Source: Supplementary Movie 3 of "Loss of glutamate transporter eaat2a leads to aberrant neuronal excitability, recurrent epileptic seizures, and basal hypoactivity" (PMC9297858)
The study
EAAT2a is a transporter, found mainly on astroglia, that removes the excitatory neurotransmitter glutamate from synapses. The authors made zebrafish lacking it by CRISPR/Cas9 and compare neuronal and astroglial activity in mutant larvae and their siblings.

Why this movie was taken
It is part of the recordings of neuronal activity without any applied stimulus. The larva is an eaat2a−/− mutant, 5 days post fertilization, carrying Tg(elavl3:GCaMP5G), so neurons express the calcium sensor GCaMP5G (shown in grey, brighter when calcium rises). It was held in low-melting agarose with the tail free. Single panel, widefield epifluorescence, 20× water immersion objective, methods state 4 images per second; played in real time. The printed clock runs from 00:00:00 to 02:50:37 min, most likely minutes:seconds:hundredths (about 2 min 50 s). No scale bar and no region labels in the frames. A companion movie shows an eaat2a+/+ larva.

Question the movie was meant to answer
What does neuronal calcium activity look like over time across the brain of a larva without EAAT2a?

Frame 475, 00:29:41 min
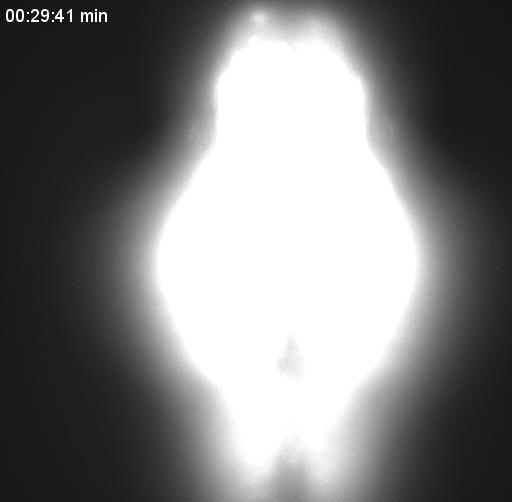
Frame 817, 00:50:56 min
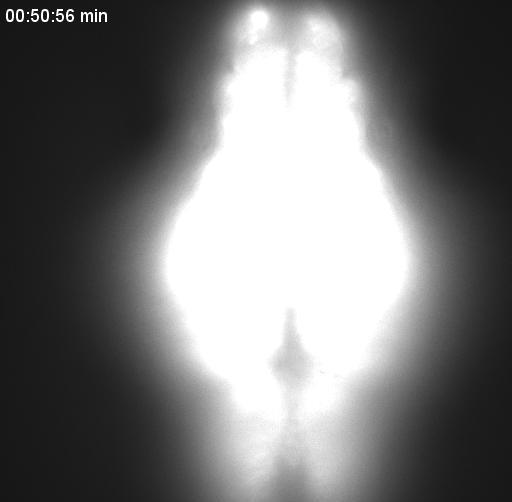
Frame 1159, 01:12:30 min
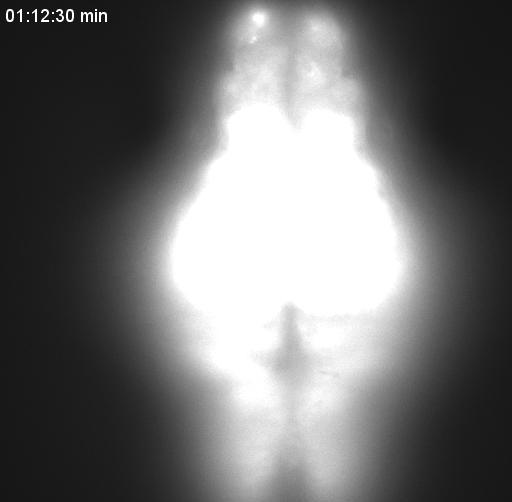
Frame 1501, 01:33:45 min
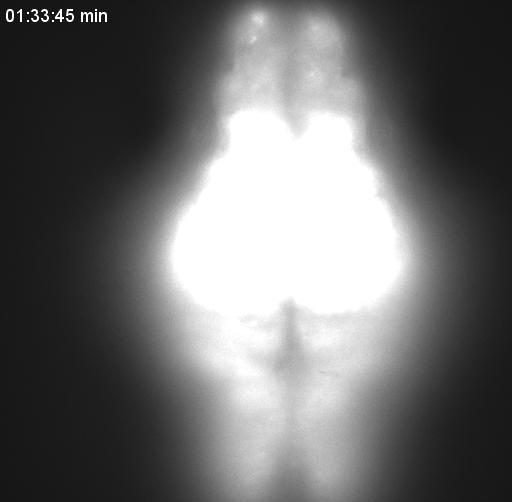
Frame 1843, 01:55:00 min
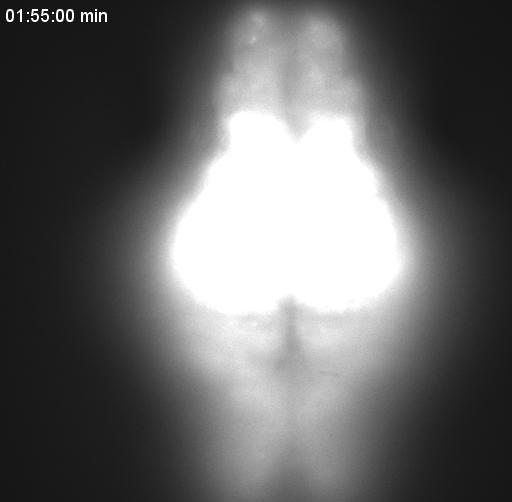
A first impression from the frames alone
One smooth, minutes-long calcium elevation without visible repeated bursts, followed by an accelerating fall. Seen: no region rebounds after its peak. The fade is slow until about 100 s in the hindbrain and later elsewhere, then speeds up. Established: GCaMP5G itself decays within seconds, and passive clearance normally slows as it proceeds. Many seizures include repeated bursts. Inference: a sustained depolarised state, possibly with depolarization block, may be holding calcium up and then ending region by region. Saturated calcium extrusion that later recovers, sensor nonlinearity, or acidification that dims GCaMP5G could give a similar shoulder.

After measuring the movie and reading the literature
Seizure calcium lingers, then falls again late
In one filmed seizure of a zebrafish larva lacking the glutamate transporter EAAT2a, neuronal calcium stayed raised for over two minutes with no bursts we could detect where the image was not overexposed, and after a slow phase it fell faster again.

What is missing comes first. No voltage, pH or calcium-insensitive control exists, no seizure was filmed in a fish with EAAT2a, and the tecta and thalamus are clipped from about 7 to 165 s. The cause of the curve is therefore untested.

What is seen: in one seizure of one mutant larva, calcium rises within seconds and stays raised for over two minutes. In 8 of 8 measured regions a slow phase is followed by a faster fall: steepest at 124 s in the cord, 140-143 s in the telencephalon, 144 s in the hindbrain and 163 s beside the tecta. No bursts were found, and a 2% test signal would have shown in 8 of 9 regions during 104-135 s; faster firing and the clipped period are untested.

Two measurements go against the first reader. Between 20 and 40 s the glow and cord fell at least as fast as they did late, so the course is fast, slow, fast. The cord also peaks twice early, at 8.5 and 15 s. Drift, gain and bleaching do not account for the curves.

The late fall recurs in 1 of 1 other mutant seizure, recorded with another sensor and optics: steepest 52-89 s after the peak in 5 of 5 regions, with a clear shoulder in 4. That movie also dips once during its rise.

Meaning is unsettled. One wild-type event halves in 1.75 s, so sensor off-rate alone does not sustain the signal. Cooperative binding can turn exponential clearance into a logistic fall, which describes 3 of 8 regions; in those, acceleration is no evidence for a switch in neuronal state. It fails in 5 of 8, where scattered light may contribute. I favour sustained calcium entry with slowly cleared glutamate, sharpened by the sensor, at about 50%; published glutamate also falls slowly then faster, but ends sooner than calcium. Depolarization block is possible; the published LFP was band-passed at 0.1-1000 Hz and cannot show a DC shift.

The source paper already plots the main result: six long humps in two larvae in Supplementary Fig. 5c, a plateau and steeper fall in Fig. 4h, and text on levels held over a minute. What is left is a shoulder and regional timing from one larva, confounded by glare and ordered differently in Movie 5. Spreading depolarization after seizures is known in rodents. The observation is real in narrowed form, ordinary for this paper, and its mechanism is open.

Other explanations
1) Sensor nonlinearity plus slow exponential clearance, no change in drive: about 20%. A cooperative sensor turns an exponential calcium fall into a logistic fluorescence fall (established). For: one logistic describes 3 of 8 ROIs (both hindbrain, cord; residual SD 0.56-0.93 grey levels against 3.7-9.0 for an exponential). Against: it fails in 5 of 8 (both telencephalon, olfactory bulb, midline, glow: 2.2-4.6 against 0.25-1.1 with an added exponential, which has more free parameters), and cord fits begin at 45 s, after its early drop. Scattered light may supply the extra component; subtracting neighbouring glow leaves the shoulder in the telencephalon (146 at 70 s, 124 at 100 s, 119 at 120 s, 55 at 160 s), an imperfect correction.
2) Depolarization block or spreading depolarization: about 15%. For: no detectable bursts; slow forebrain recruitment; published LFP deflections of roughly 10-20 mV. Against: LFP band-passed 0.1-1000 Hz, so no true DC shift can be read; the paper calls PTZ deflections comparable; smooth calcium is also expected from fast summating firing.
3) Acidification dimming the sensors: about 10%. Could shape the early drop and shoulder. GCaMP5G, GCaMP6s and iGluSnFR may all be pH-sensitive, so their agreement does not exclude it.
4) Overloaded extrusion recovering late, or other: about 5%, untested.
5) Bleaching, drift or gain as sole cause: not supported. Background 22.5 to 23.0, all ROIs end above baseline, drift <=0.2 px. Clipping hides the tecta but does not make the unclipped curves.

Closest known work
Nearest, opened: PMC9297858 (source), which plots the long humps and late fall of the same seizures. Left as new: only the shoulder and regional timing of recovery in this movie, from one larva and confounded by glare.
PMC6707163 (opened, passages): zebrafish PTZ seizures with neuronal and glial calcium, LFP and iGluSnFR; no sustained plateau or block in passages returned.
PMC6424556 (opened, passages): larval zebrafish PTZ, recurrent ictal-like events with synchronous calcium waves; drug-induced.
PMC8044138 (opened, passages): mouse focal seizures culminating in spreading depression; DC recorded.
PMC13607438 (opened, passages): PTZ generalized seizures starting spreading depolarization at several sites; not fish.
PMC10445687 (opened, passages): Scn1a mouse; the search returned only methods text; SD complexes are from its abstract.
PMC10884165 (abstract only). Three searches for zebrafish SD or block gave no direct match (titles and abstracts only).

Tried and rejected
Single exponential: worst of three models in 8 of 8 ROIs. Bursts: none found within the tested band and windows. 'Slow until late': contradicted in glow and cord by an early fast drop. Inward recovery: confounded by glare and not repeated in Movie 5 (0 of 1). Drift, gain, duplicate frames: not supported. Tectal course: not measurable. Movie 5 shoulder-ratio map: noisy, not used. Corrected from my first report: burst injection gain 2.2-4.6-fold, not 2-6; Movie 5 delay 52-89 s by ROI, not 60-70 s.

